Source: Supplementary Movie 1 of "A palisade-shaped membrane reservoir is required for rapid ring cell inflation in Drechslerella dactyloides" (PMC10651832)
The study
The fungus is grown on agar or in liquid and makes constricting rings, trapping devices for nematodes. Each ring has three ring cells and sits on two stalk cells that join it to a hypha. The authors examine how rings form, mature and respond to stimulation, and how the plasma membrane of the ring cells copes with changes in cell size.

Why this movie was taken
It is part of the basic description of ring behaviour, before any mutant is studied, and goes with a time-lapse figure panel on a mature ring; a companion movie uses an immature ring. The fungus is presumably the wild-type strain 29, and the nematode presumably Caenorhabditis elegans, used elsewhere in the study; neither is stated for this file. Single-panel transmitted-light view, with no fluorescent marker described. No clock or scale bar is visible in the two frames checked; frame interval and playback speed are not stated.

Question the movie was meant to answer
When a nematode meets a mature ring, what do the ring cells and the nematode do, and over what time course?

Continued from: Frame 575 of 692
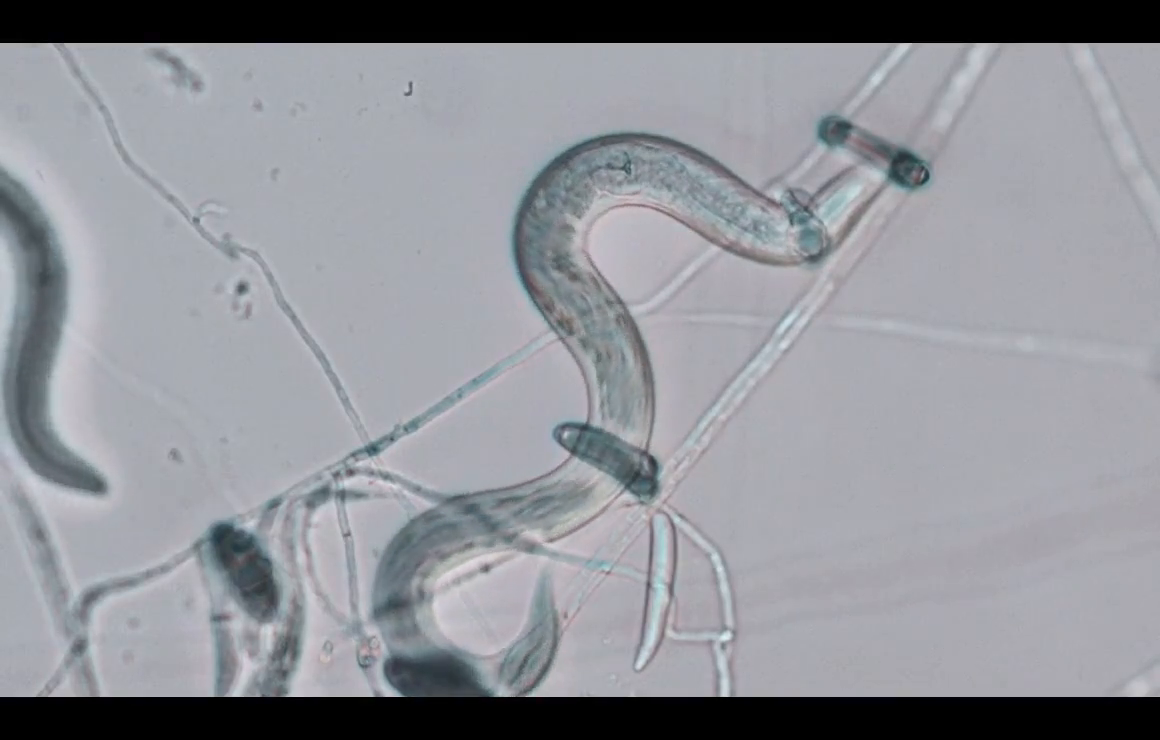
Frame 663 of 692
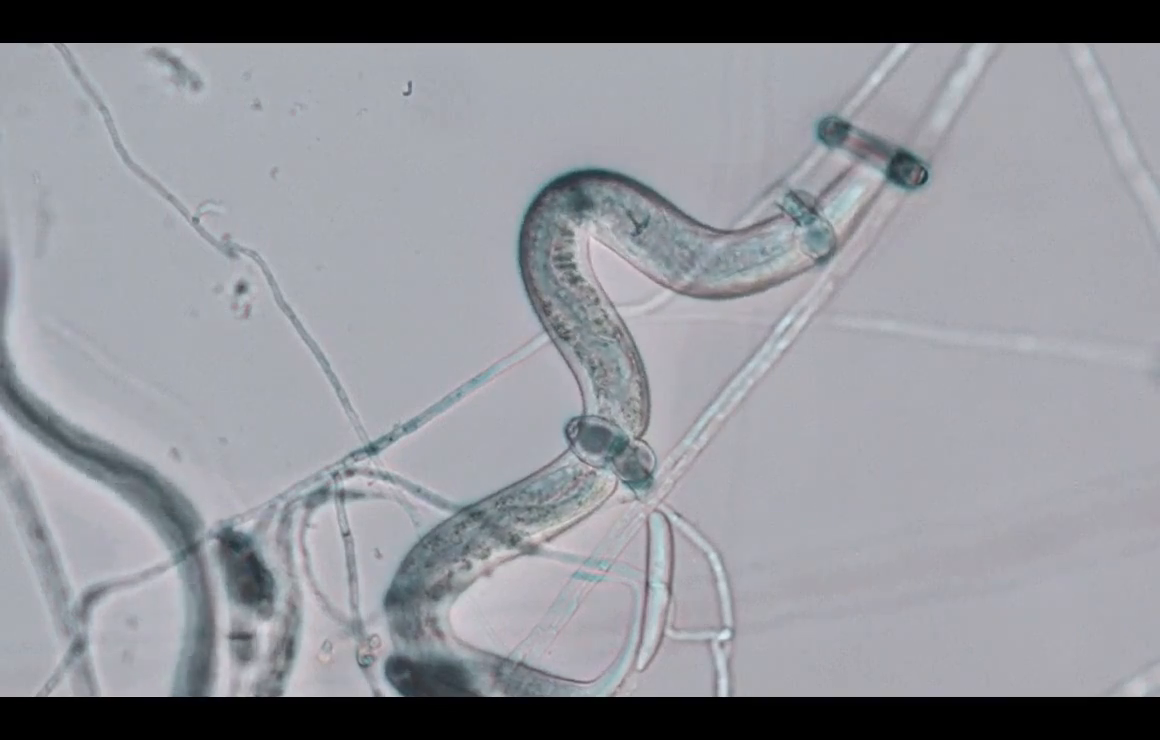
The second ring has now fired, so the captive is clamped at two places. Its cells stay dark and slender while the worm holds fairly quiet, with its tail hook loosening only a little. At about frames 609–615 they begin to bulge and pale, and in the same few frames the free tail whips outward. Whether the tail's stroke triggers the ring or answers its grip cannot be separated. The visible band widens from about 35 to 40 pixels in this burst and more slowly to about 46 by frame 640. The ring's position barely changes, so this is inflation rather than tilt, probably by rapid water entry with stored membrane supplying new surface. Meanwhile the mottled contents gather into a round, smooth core by about frame 637, matching the large vacuole that assembles about 2.5 s after inflation in this fungus (PMC9769606).

This confirms that the oval was a ring threaded by the tail, and rules out the earlier suggestion that it was incompetent. Sustained pressure from the thicker body, accumulated rubbing or the tail flick itself may have brought the stimulus to threshold.

Afterwards the neck sags and the hairpin sharpens between the rings, so muscles there probably still contract, while the first ring stays swollen. The other nematode slides past another dark oval, which does not swell, and the farther ring also stays slender: firing remains local to each ring.

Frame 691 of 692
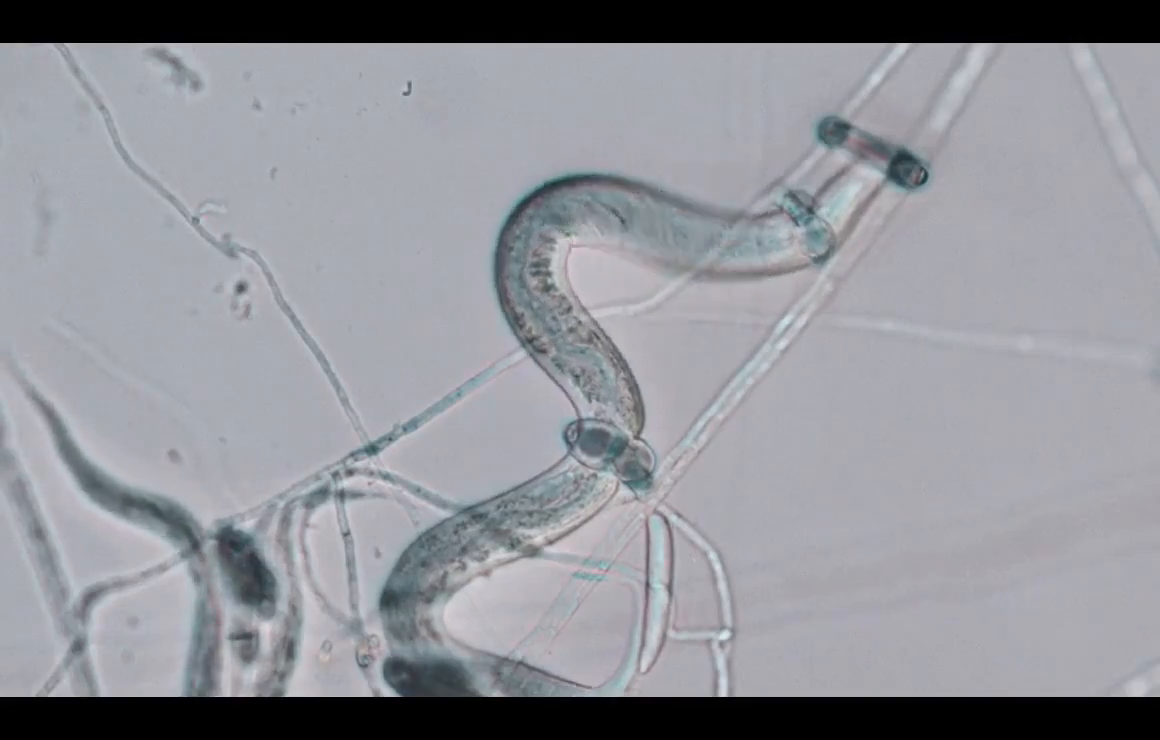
The two fired rings now hold the captive nematode front and rear while the body between them still works. The hairpin broadens slightly at first, then the sagging neck snaps straight at the end, blurring while both rings stay sharp, so body-wall muscle is still contracting or releasing quickly. Before the second ring fired, neck slack fed sliding through it. Now the slack goes into a wider bend, and the body beyond that ring barely shifts, as expected if the clamp blocks sliding. The body also narrows on both sides of the second ring, consistent with real constriction. Its cells keep their lobed, swollen form under this load, suggesting that inflation is complete and turgor is sustained.

The free nematode glides past the dark oval, quickly and then more slowly, with a fine end trailing that is probably its tail, so it is probably crawling forward. The oval and the farther ring stay dark. Over the movie, each of the two closures followed loading of the ring by the body inside it; glancing outside contact triggered none.

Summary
*Drechslerella* rings are contact-triggered traps: three slender cells swell into the lumen, probably by rapid water entry with stored membrane supplying new surface, and grip whatever is inside. At frame 1 the nematode's head end lies in an unfired ring. It pulls back from a farther ring and levers against the nearer one through frame 55 without visible swelling. The nearer ring fires at about frames 119–135, its dark cells becoming rounded and pale, and stays swollen to the end. The head beyond it straightens as the cells swell and afterwards hardly moves.

The worm behind the ring keeps working. From about frame 173, bends travel from tail toward head, matching attempted backward crawling, but its front gains no clear distance. From about frame 239 its tail runs through a second ring, and thicker body slides in by frame 575. That ring fires at about frames 609–615, as the free tail whips outward, leaving the worm clamped at two places while the body between still moves at frame 691. The frame interval is not stated, so these times cannot be given in seconds.

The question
The movie answers partly. Ring cells tolerate some contact, then swell from slender and dark to rounded and pale, and remain inflated. Compare the first ring at frames 99 and 143, and the second at frames 605 and 651. Closure has two phases. In the second ring the outline jumps within a few frames and widens more slowly until about frame 640, while the contents gather into a round core, probably the large vacuole that other work sees about 2.5 s after inflation (PMC9769606). If that timing held here, one file frame would be roughly 0.1 s, but this is a guess. The nematode bends, backs and thrashes long after capture (frames 165–691) but is not seen to escape. The order of events is clear. Absolute durations are not, because no clock is given and the moment of effective stimulation is unseen. The movie does not show membrane supply, water flow, signalling or the prey's death. Maturity of the rings is taken from the background; in the companion movie a nematode slides its whole body through an immature ring that never closes.

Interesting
1. The second ring tolerated the sliding tail and body from about frame 239 to 609, and fired only after thicker body filled it. Both rings began to swell when the worm had been fairly quiet, not during its strongest thrash. Triggering may need sustained or accumulated pressure, or involve a delay, although a tail flick coincides with the second firing. I am confident of the sequence, less of the cause. Pressing inner faces with calibrated probes of varied force and duration would test this.

2. The captive's backing probably fed its own tail into the second ring, so an escape response may promote further capture. Threading is nearly certain; attributing it to reversal is moderately secure. Reversal-defective worms could be compared with wild type, with calcium imaging of backward command neurons.

3. Each firing stayed local: the farther ring near the first remained slender, and outside contact fired none. Triggering may be confined to a ring and to its inner face. I am confident about this movie, but it shows few rings and the loads are unmeasured. Touching inner and outer faces while imaging calcium across neighbouring rings would test it.

